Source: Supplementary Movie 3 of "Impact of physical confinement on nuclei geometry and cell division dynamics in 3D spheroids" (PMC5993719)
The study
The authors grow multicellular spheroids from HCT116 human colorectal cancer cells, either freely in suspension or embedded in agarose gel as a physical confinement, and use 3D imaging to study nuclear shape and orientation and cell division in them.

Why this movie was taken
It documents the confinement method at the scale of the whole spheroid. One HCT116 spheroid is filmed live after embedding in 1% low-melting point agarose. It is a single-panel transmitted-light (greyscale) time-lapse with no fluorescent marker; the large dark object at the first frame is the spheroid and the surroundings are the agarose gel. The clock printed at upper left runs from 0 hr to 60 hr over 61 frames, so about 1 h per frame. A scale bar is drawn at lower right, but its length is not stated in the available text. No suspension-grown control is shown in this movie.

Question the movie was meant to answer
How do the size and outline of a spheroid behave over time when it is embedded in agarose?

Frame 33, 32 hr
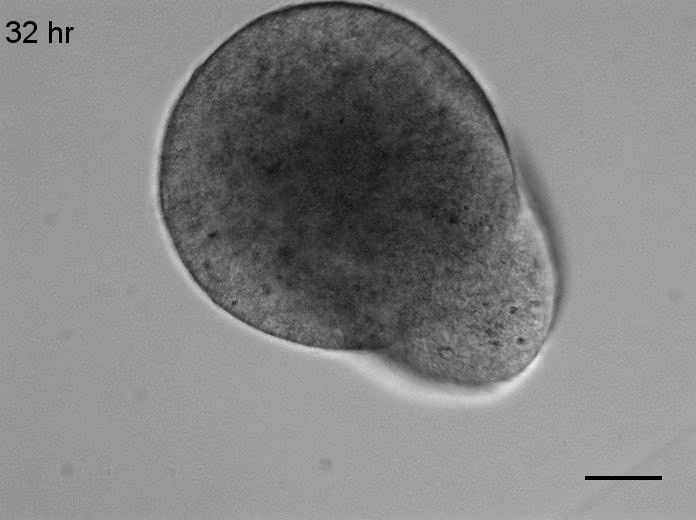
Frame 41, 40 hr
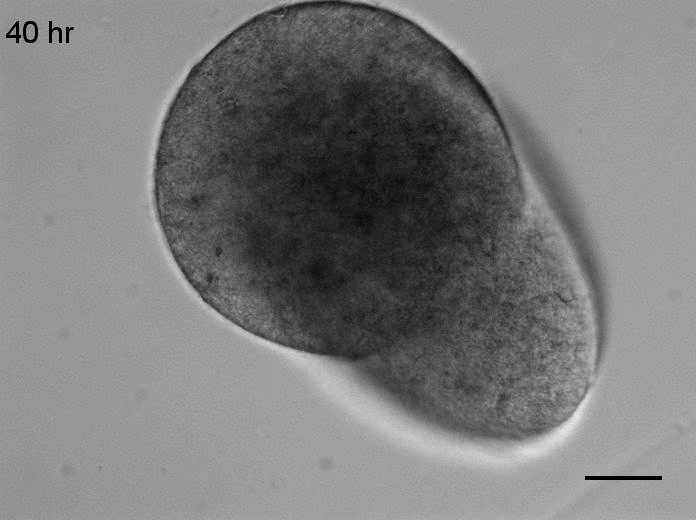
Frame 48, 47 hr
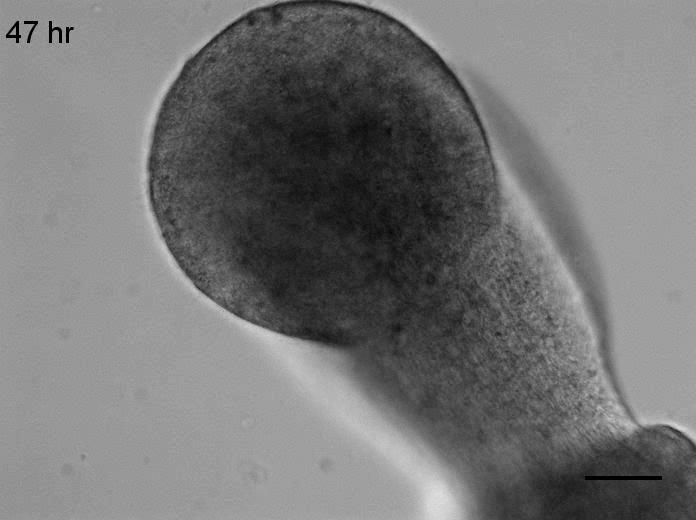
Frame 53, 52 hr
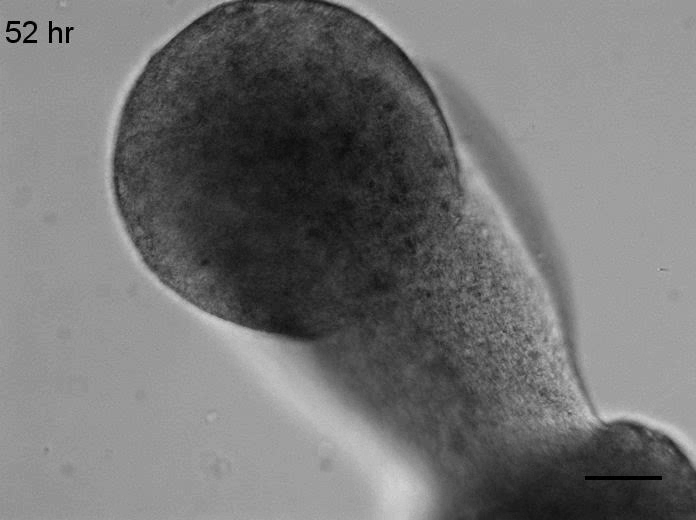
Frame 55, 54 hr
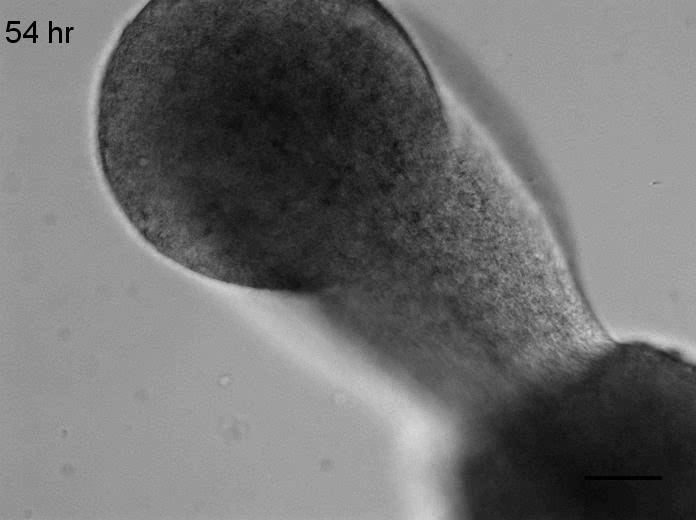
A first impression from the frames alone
The second breakout empties part of the main mass into a wide head, as if stored pressure were discharged through a nozzle. Seen: between 42 and 44 hr the lobe goes from a rounded tip to a stalk with a dark head leaving the field, and the main mass becomes narrower (about 4 to 5% by 47 hr). The first breakout produced no such shrinkage. Inference: reaching the gel edge or a weak plane removed the resistance, so recoiling gel and tissue surface tension squeezed out a cohesive, fluid-like mass. The head flaring beyond a narrower channel resembles extruded viscoelastic material. This reveals considerable stress still stored nearly a day after the first failure, with growth as only a partial cause.

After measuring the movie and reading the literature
Trapped tumour ball shrinks in two sudden releases
In one filmed spheroid, a ball of tumour cells growing inside agarose gel shrank abruptly both times it gained a way out (slightly at 25 hours, clearly at 44 hours), while its tissue flowed towards the opening.

This is one spheroid, filmed in one focal plane, with no beads in the gel. Gel recoil and 3D volume, the two tests that would decide the cause, cannot be run.

The first reader saw the main body narrow when its lobe broke through a second time, and read this as stored pressure discharged through a nozzle. The shrinkage is real. A circle fitted to the free wall gives a radius of 176.1 px at 42 h, 170.9 at 44 h and a plateau of 167.0 from 50 h: 5.2%, near 15% of volume if spherical. The 43-44 h step, -4.8 px, stands against growth of 0.38 +/- 0.15 px/h, with 15 of 15 wall angles moving inward and 5 of 5 arcs agreeing. Edge sharpness is steady through 47 h, so focus does not explain it. With wall shift removed, 41 of 46 matched patches move toward the outlet, faster in the middle and front than at the rear; before any rupture 7 of 61 did, with a median near zero.

The contrast with the first breakout is wrong. At 24-25 h the radius also steps inward, by 1.1 px, 14 of 15 angles move inward, and 36 of 37 matched patches flow to the breach. Both of two releases shrink the body, the second far more. Between them the wall expanded again, so the later discharge need not be stress left from the first.

Growth alone cannot draw a wall inward. The body lost about 1.8e6 px3 in the 43-44 h interval, against a combined gain of about 0.67e6 px3/h before (shape-based). Release of stored compressive stress is the best account, by inference. Whether stretched gel, compressed tissue or surface tension of the head supplies the force is untested.

Evidence against a simple elastic discharge: only 20-26% of the radial stretch is recovered, optical density hardly falls at the second event, and the whole sample drifts, which mixes stage and gel motion. 'Empties' overstates it, since about 85% remains. That the lobe reached a gel edge is unproven: the neck lies some 50 px short of the faint line.

The paper reports gel rupture and rapid deformation after about 30 h, with this movie and Fig. S2; Figs 1-4 do not show it. The nearest work is PMC9266885, with protrusions forming in about 1 h from DLD-1 spheroids in agarose. Pressure-driven bursts (PMC8867140) and agarose cracks (PMC2645686) are known. What remains new is measured shrinkage, re-loading and small recovery in one spheroid.

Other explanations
1. Tilt, focus or stage shift narrowing the outline. Against: a sphere's silhouette does not change with tilt, sharpness is constant through 47 h, and both sides move inward on 5 of 5 arcs. For: the sample does drift after 42 h, and a non-spherical mass could tilt a little. Likelihood 0.05.

2. Growth alone into an easier path. For: lobe and mass both grew from 25 to 42 h, and tissue was already flowing at 36-43 h (59-61 of 61 patches). Against: no inward wall step is expected. As sole cause 0.05.

3. Surface tension of a free head drawing tissue out. For: a rounded cohesive head, hours-long relaxation. Against: core flow at the first breakout, with almost no free head. As main cause 0.15.

4. Decompression of cells or interstitial fluid, with the gel following passively. For: confined spheroids relax and swell fast when freed (PMC3848935); small gel recovery. Against: decompression alone should enlarge the main mass. Not separable without beads. Likelihood 0.3; overlaps the best explanation.

5. Active invasion. Against: agarose is non-adhesive (for MCF7, PMC10875056 abstract), flow spans the core, onset is abrupt. No inhibitor test. Likelihood 0.05.

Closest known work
Nearest: PMC9266885 (opened). DLD-1 colorectal spheroids in 1-2% agarose grow isotropically to 48 h, then form a protrusion within about 1 h, with cells aggregating around it. Same: system, abruptness, mass at the protrusion. Differs: explained by solid stress and phenotypic transition; no shrinkage of the parent in the passages read. Its Video S1 was not seen, so it may show the same. Left as new: measured shrinkage of the parent mass at two releases, re-loading between them, and the small recovery.

PMC8867140 (opened): pressure-driven bursts from cervical cancer aggregates in soft collagen, also into pre-made holes. Differs: adhesion- and contractility-dependent swelling within 8 h; adding agarose reduced bursts.

PMC2645686 (opened): agarose fails in planar cracks by growing spheroids, which become oblate. Differs: no discharge in passages read.

PMC3848935 (opened, a check, same group): rod-like spheroids relax fast on removal from PDMS. Differs: no outlet.

PMC8726498 (opened): model of stress build-up and release, with growth regained once gels are removed. Differs: no fracture or extrusion found.

PMC11538219 (opened): macrophage spheroids, assumed microcracks in agarose. Differs: no discharge.

PMC2364140 (abstract only): solid stress and its relief in agarose.

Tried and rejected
Optical density as a thickness check: falls at the first release (1.126 to 1.074) but hardly at the second (1.310 to 1.297), then rises at constant radius; confounded by lobe overlap, darkening and late defocus, so it does not confirm thinning. Dust as gel marker: fixed to the optics, cannot show gel recoil. First tip measurement was contaminated by the scale bar before frame 39; the masked one was used instead, though not quoted as evidence. Head volume: leaves the field. Single long arrows in a check are mismatches; only medians and counts are used, and matching fails for 15-24 of 61 patches in the two release hours. Faint line as the gel edge: undecided. An earlier draft gave 16 of 16 angles at the first event; the output shows 14 of 15 inward.

